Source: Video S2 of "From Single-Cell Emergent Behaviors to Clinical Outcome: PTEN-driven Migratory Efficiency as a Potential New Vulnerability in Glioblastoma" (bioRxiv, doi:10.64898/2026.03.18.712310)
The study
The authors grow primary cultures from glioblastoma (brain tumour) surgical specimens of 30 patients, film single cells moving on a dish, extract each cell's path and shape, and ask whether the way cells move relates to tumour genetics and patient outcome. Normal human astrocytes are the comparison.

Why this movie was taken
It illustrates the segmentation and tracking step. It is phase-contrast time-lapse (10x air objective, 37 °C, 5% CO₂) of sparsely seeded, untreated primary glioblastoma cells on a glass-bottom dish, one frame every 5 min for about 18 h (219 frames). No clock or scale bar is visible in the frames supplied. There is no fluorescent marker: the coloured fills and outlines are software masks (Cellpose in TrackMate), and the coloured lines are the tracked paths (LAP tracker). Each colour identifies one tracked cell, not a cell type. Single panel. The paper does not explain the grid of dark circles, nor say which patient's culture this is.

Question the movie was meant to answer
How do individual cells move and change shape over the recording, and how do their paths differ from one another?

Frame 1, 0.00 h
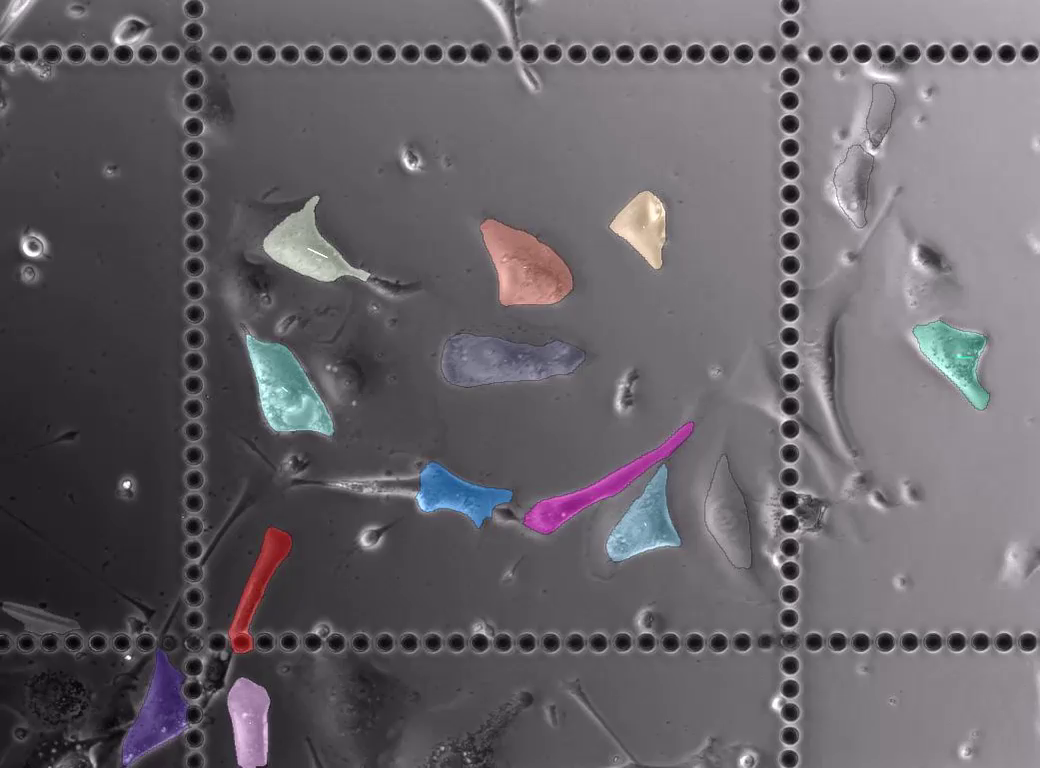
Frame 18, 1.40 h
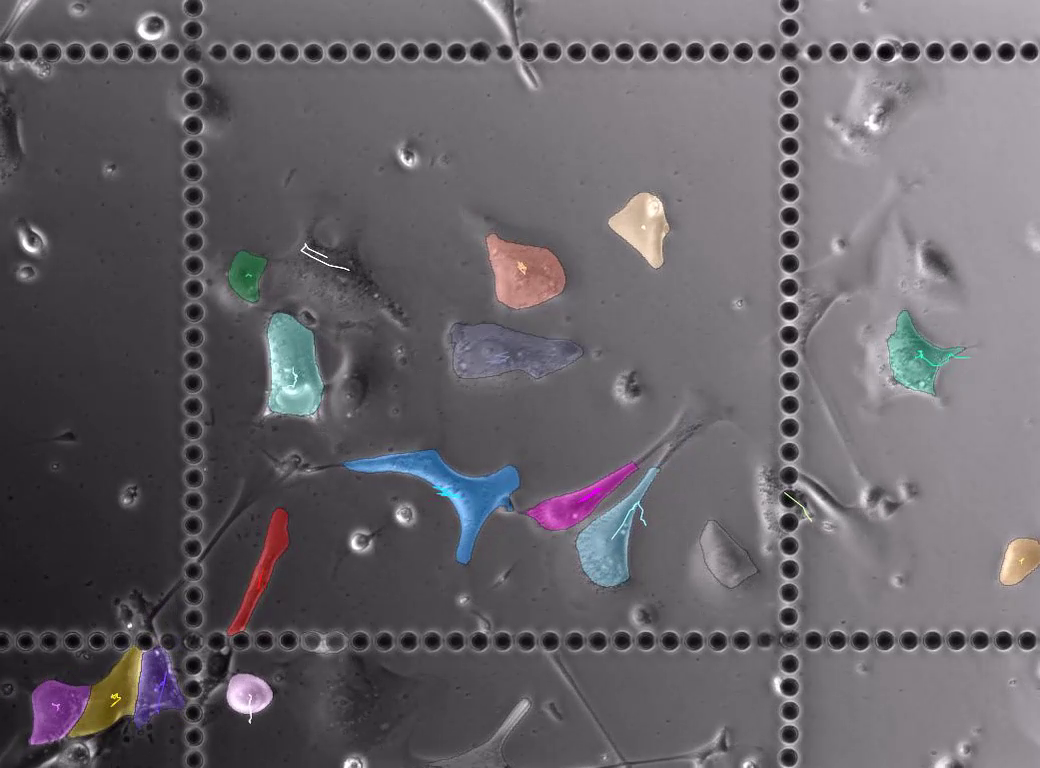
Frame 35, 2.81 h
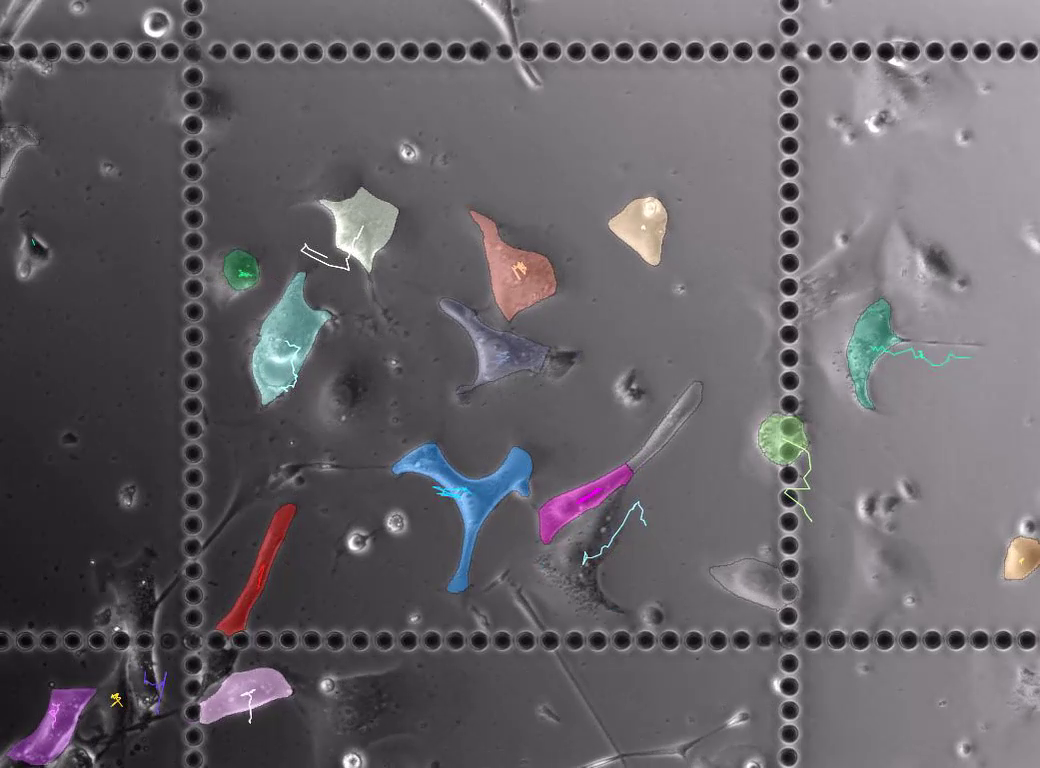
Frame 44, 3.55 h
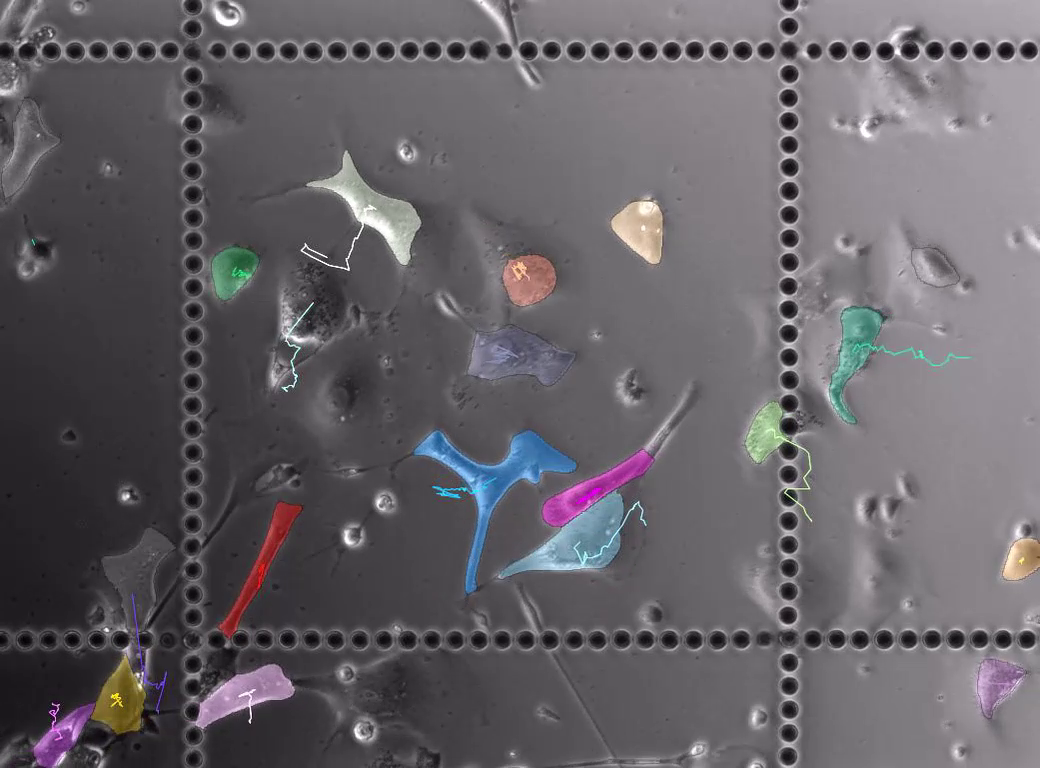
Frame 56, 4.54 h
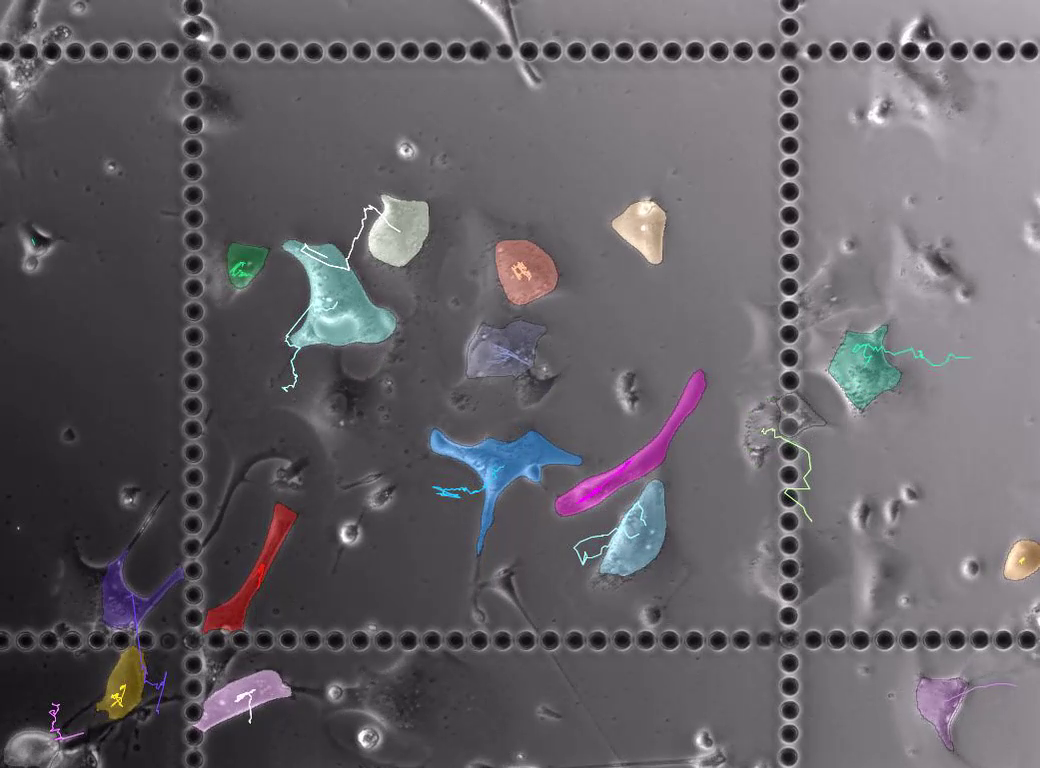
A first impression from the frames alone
One large ring- or crescent-shaped inclusion persists through 18 h of remodelling. Seen: the same cell carries a bright ring or crescent at the start, during smooth migration, during ruffled collapse and at the end. It moves with the body and changes between crescent, hook and near-complete ring. No other tracked cell shows one this prominent. Inference: it may be a large vacuole indenting the nucleus, an engulfed cell or corpse (cell-in-cell), or an unusual nucleus. The cell still travels a long curved route, so the inclusion does not prevent motility. Identity is unknown from phase contrast.

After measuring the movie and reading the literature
A crawling tumour cell carries one giant vacuole
One glioblastoma cell in one movie carries a single large, clear, kidney-shaped compartment beside its nucleus, most likely a fluid-filled vacuole, for the whole 18 hours while it crawls and changes shape.

What would settle the identity, a fluid or membrane dye and a z-stack, does not exist for this movie. What follows concerns one cell in one recording.

The first reader saw a bright ring or crescent inside a teal-masked cell. The paper's Video S1 is the same field without masks, and the object is plain there: a large, smooth, bean- or D-shaped clear compartment with a bright inward halo, recognisable in all frames viewed from first to last. The observation is confirmed. The 'ring' and 'hook' are the bright rim of one object dented on one side.

It is probably not the nucleus: an oval body with a nucleolus-like spot lies beside it, clearest in frames 85-97. It does not look like a living engulfed cell, since the inside is smooth and has no nucleus. A rounded dark body in the dent could be the cell centre or a second nucleus.

The serious rival is a hole through the cell, because dish and vacuole can look alike in phase contrast, and in frames 42-50 they do. Against a hole: the object travels 250 px with the cell; dark granules cross it, and 10 of 11 listed tracks move 7-25 px relative to the glass; its inner pattern travels with it (r 0.81 against 0.43 fixed); and two genuine gaps in the field closed within about 20-50 min. Some results weaken the case. Area looked steady in filtered outlines (CV 9.5%), but an unfiltered re-run gave CV 22%, partly from outlines spilling to the cell edge, so constant size is not shown. The dot-persistence test barely separates inside from dish (21% against 31%), and the dish-match correlations overlap their control. A pocket of medium under the cell also remains possible.

The best reading is one giant fluid-filled vacuole, about 70% likely. Two other cells have smaller bright round inclusions. Origin, frequency and effect on movement are untested; the cell merely still crawls.

The paper does not mention it in the passages, figures and supplement examined. Spontaneous giant vacuoles in cultured animal cells are known (PMC5342458). Glioblastoma vacuoles are described under death-inducing drugs (PMC3118192). The nearest paper, on giant single vacuoles in detached epithelial cells, reports that they break up after re-attachment (PMC11542918). What is left as new is long persistence in one untreated, attached, crawling cell: one more example of a known kind.

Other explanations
1. A hole right through the cell (cytoplasm looped round bare dish), about 15%. For: dish-like grey, inward halo like outer cell edges, very thin bounding strand in frames 12-20 and 42-50, area not demonstrably constant. Against: lasts 18 h, moves about 250 px with the cell, never seen to open outwards, crossed by moving granules; two real gaps here closed quickly. Debris floating in a hole could mimic the granules.
2. Medium pocket trapped under the cell (basal dome), about 8%. For: would look alike and allow granules above. Against: it would have to stay sealed while sliding about 250 px. Phase contrast cannot exclude it.
3. Living engulfed cell or corpse, about 4%. Against: smooth interior, no inner nucleus or shrinking body. An emptied entotic vacuole would be a subtype of the best explanation and is not excluded.
4. Unusual nucleus, about 2%. Against: a separate nucleus with nucleolus-like spot. A second nucleus indenting the object is not ruled out: a rounded dark body with a central spot sits in the concavity in frames 82-90.
5. Mask, drift or focus artefact, under 1%: present in raw video; drift at most 3.9 px.

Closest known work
Nearest opened: PMC11542918 (passages), a giant unilocular vacuole in epithelial cells detached from matrix with actin disrupted. Same: one huge vacuole dominating a cell. Different: adherent cells did not form them, and after re-attachment they broke up and were eliminated; here a spread, crawling, untreated cell from a glioblastoma culture keeps a comparable object for 18 h. That persistence, in one cell, is all that is left as new.
PMC3118192 (opened, passages): phase-lucent macropinosome-derived vacuoles in U251 glioblastoma cells. Same: optical appearance, tumour type. Different: drug-induced, many, fusing, ending in death.
PMC5342458 (opened, passages): review stating that giant vacuoles in cultured animal cells can arise spontaneously, so the general phenomenon is known.
PMC7948989 (opened, passages): vacuoles in senescent tumour cells and fibroblasts from macropinocytosis; a possible origin, senescence untested here.
Abstracts only: PMC5490010 (transcellular tunnels), PMC9944300 (giant vacuoles as basal outpouchings), PMC10907354 and PMC7563411 (entotic vacuoles with crescent host nuclei).

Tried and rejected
- Automatic thresholding of the object: lost it at once; discarded.
- 'Constant area' claim: the filtered trace supported it, the unfiltered re-run gave CV 22% with visible outline errors; claim withdrawn to 'same order of size', and the probability lowered from 75% to 70%.
- First dark-dot test: halo minima counted as dots and the dish control failed (5.7% fixed); discarded. The stricter version is used with its noise stated.
- Raw lab-versus-co-moving correlation (-0.09 against 0.65) is partly halo; the distance-corrected version is quoted.
- Automatic area of the closing gap: seeds missed the gap and gave rising values; only visual closure is used.
- Living engulfed cell, and the object being the nucleus: not supported by raw frames.

